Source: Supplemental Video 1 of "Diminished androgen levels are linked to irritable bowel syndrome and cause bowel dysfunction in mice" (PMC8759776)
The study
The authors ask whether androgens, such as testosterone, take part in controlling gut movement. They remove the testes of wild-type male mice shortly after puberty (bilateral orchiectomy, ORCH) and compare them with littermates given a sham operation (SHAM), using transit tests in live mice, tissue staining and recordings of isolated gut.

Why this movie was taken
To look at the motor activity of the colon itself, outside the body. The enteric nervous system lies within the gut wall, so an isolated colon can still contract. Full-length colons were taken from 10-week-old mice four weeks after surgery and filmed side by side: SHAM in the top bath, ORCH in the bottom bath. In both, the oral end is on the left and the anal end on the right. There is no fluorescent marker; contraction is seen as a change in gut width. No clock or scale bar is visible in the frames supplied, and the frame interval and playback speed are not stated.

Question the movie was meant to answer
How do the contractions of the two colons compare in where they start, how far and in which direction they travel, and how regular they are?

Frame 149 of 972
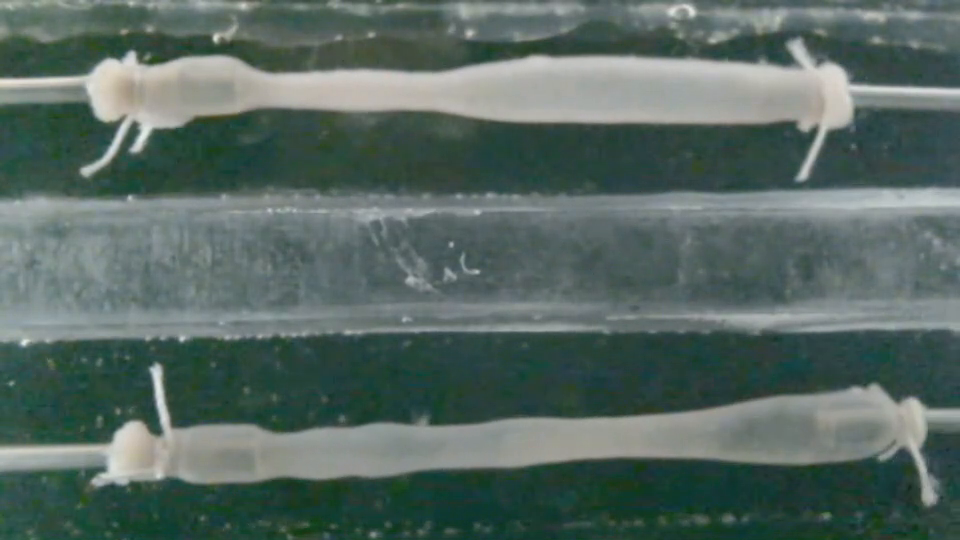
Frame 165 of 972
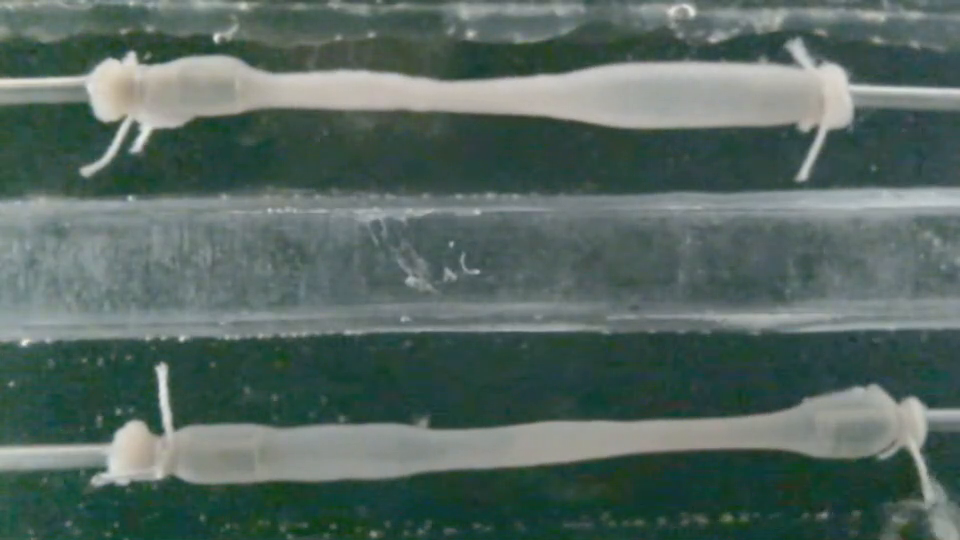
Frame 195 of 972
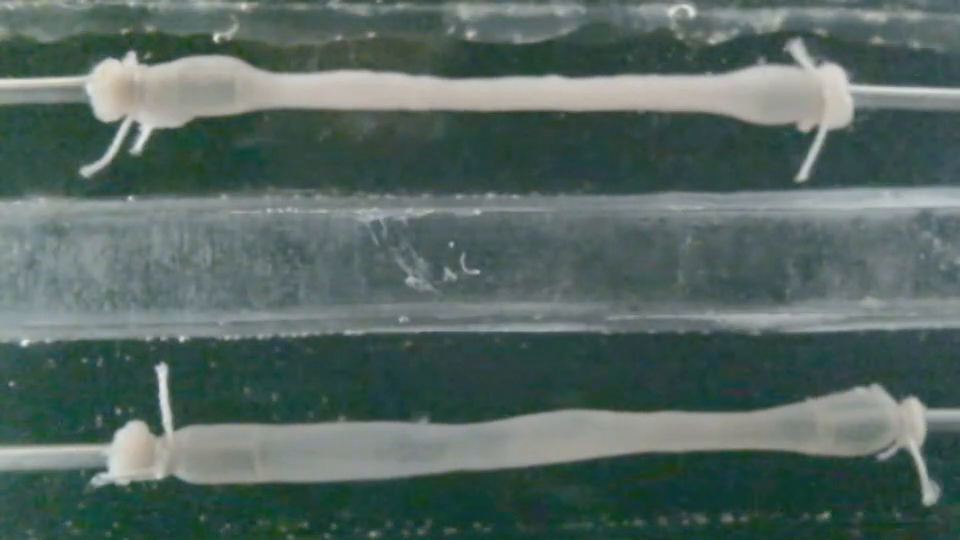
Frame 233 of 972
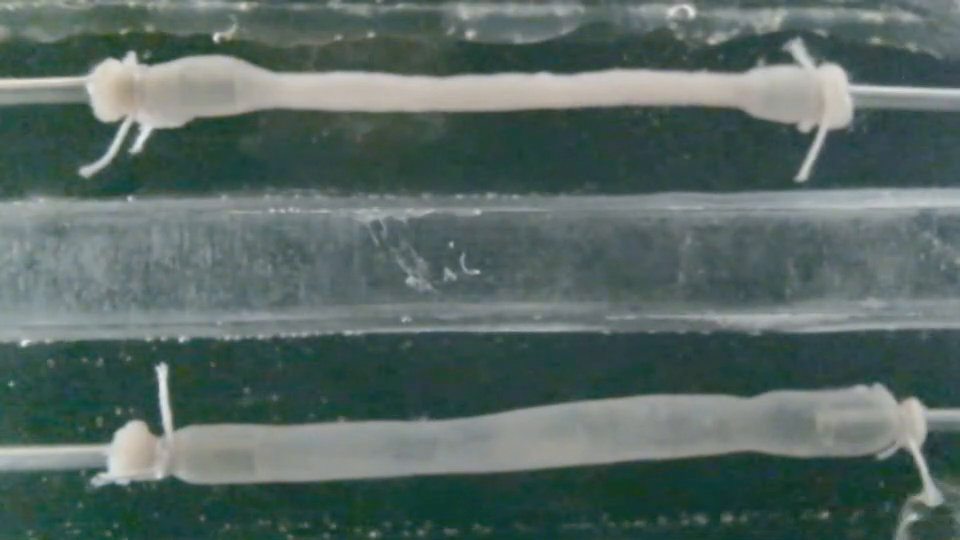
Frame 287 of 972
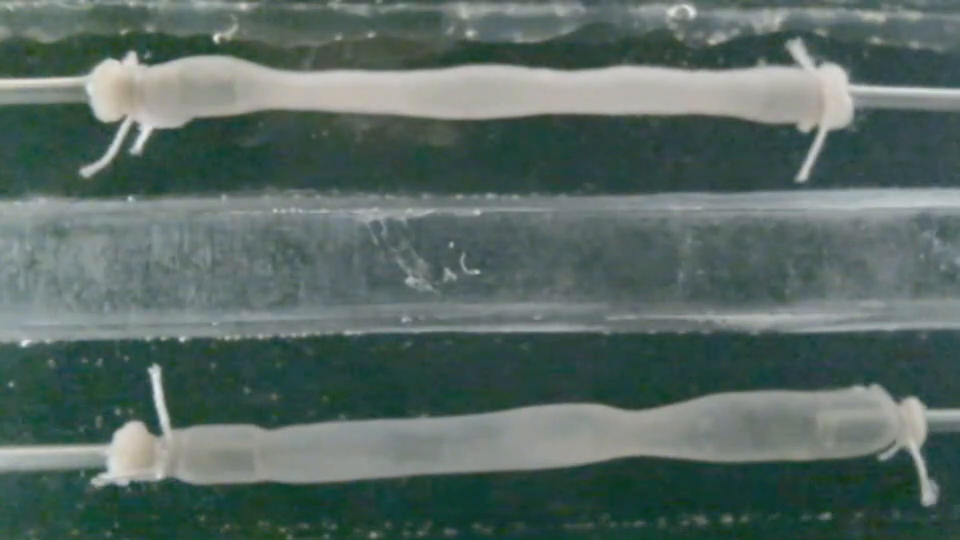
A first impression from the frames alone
The ORCH distal initiation site moves stepwise toward the anus. Seen in frames: the leading constriction forms around mid-colon in episodes two and three, about two-thirds along in episode four (frames 416-444), further anally in episode five (frame 610) and beside the outlet tube in episode six (frame 860). The distal length left to sweep shortens each time. Inference: a fixed pacemaking site would not drift like this. The site could follow the most excitable or most stretched wall, or a slow gradient of refractoriness or rundown spreading from oral to anal. The background mentions no drift.

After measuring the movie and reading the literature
Contraction start site creeps toward colon's outlet
In one isolated colon from a castrated mouse, the place where the distal contraction first appears moved toward the anal end over five successive episodes, while a second contraction kept starting at the oral end; why this happens is not known.

This is one colon and five onsets, so neither recurrence, nor an androgen effect, nor a cause can be tested. Within that limit the drift is real. The first narrowing of the distal contraction lies at 537, 544, 632, 699 and 795 px in episodes two to six, from halfway along the span between the tubes to the outlet tube. That is three clear steps in four transitions; episodes two and three start together. The order survives nine thresholds and five baseline choices, and the wall slides by only about 12 px.

The first reader described half of a two-site pattern. A second contraction starts at the inlet tube tip in all five episodes, always after the distal one at matched thresholds, and does not move. It deepens overall, with minimum width going 47.8, 41.1, 35.4, 36.3, 32.8 px, so rundown spreading from the oral end does not fit. Mid-colon contracts by 29, 31, 42, 15 and 0%: it fails only at the end, and was strongest in episode four, after the site had begun to move.

Three accounts remain. Mid-colon may lose its ability to initiate as intervals lengthen from 136 to 242 frames and the middle widens. These trends share the same five time points, and in SHAM the site and width run the opposite way. Recovery may set the site: the onset falls within the earliest-recovered wall in episodes two, three and four; episode five is uninformative and episode six contradicts it. Or the origin may simply wander and have come out ordered, as SHAM onsets at 408, 430, 744, 686 and 644 px suggest. The locally widest wall predicts the site in only one of five episodes. I lean to the first, at about 40%.

The source paper calls ORCH contractions disorganized and not consistently oral to anal. Figure 3 and Supplemental Figure 1 do not plot site of origin, and the paper's definition counts only proximally started contractions.

The nearest known result is that origin varies within a single wild-type mouse recording, including to the distal colon (PMC3625748). Distal-first tandem contractions and distension between two rings are described in rat (PMC3618275). What is left as new is only the ordered retreat. Plotting origin against episode in the existing 15-minute recordings, three from each of six mice per group, would show whether it recurs.

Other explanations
1. Known wandering of the origin that happened to come out ordered, about 25%. For: origin varies within one wild-type recording and the SHAM colon wanders. Against: chance of full order in a stated direction is 1/120, or 1/60 if episodes 2 and 3 are a tie, but the trend was picked after the fact.
2. Recovery from the previous wave sets the site (refractoriness), about 20%. My first draft dismissed this too strongly. For: the onset lies inside the earliest-recovered wall (within 6 frames of the longest rest, 95% recovery) in episode 2 (450-560, onset 537), 3 (450-562, onset 544) and 4 (546-638, onset 632). Episode 5 is uninformative because that zone is 476-806. Against: episode 6, where the zone is 494-600 and the onset is at 795; and before episodes 5 and 6 every sampled site had been relaxed for at least 68 and 142 frames. So it fits 3 of 4 informative episodes and fails the largest displacement.
3. The site follows the locally widest wall, about 7%. In episode 4 the onset (632) is near the widest point (656), but in 4 of 5 it is not: 537 against 780, 544 against 656, 699 against 622, 795 against 626.
4. Rundown spreading from the oral end, about 5%. Against: oral contractions deepen.
5. Tissue sliding, threshold or imaging artefact, under 3%.
6. A castration effect: cannot be judged from one colon per group.

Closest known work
Nearest: PMC3625748 (opened, passages). Isolated colons of male wild-type and Nav1.9-null mice: site of origin 'varied between preparations and during the recording period in a same preparation'; wild type 52% proximal, 20% mid, 14% distal, 14% simultaneous; parameters 'usually wane with time'. Same: origin changes within one recording and may be distal. Differs: three force sensors; no ordered drift in the passages read.
PMC3618275 (opened, passages). Fluid-filled rat colon: tandem contractions that may begin with the distal one, and sustained distension between two narrow bands (n=2). Same: the two-site form and the final shape. Differs: rat; no stepwise shift in the passages read.
PMC11937701 (opened, passages). Mouse: small distal contractions often precede the proximal one, but run retrogradely.
PMC8355373 (opened, passages): 8% of fluid-evoked contractions start mid colon.
PMC4021129 (opened, passages): frequency and extent depend on stretch and mounting.
PMC11390470 (opened, passages): counts only orally started contractions.
Left as new: only the ordered anal retreat of the distal site, in one colon.

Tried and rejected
First kymograph run gave no output; a faster version replaced it. Patch matching at 470-620 px hit its search limit and was dropped; tissue marks were checked by eye. Oral-to-anal rundown came out against. Local maximum width failed in 4 of 5 episodes. Refractoriness was first dismissed, then restored as a live rival after a direct test. Mid-colon width as the driver came out the opposite way in SHAM. Nine literature searches found no ordered drift.

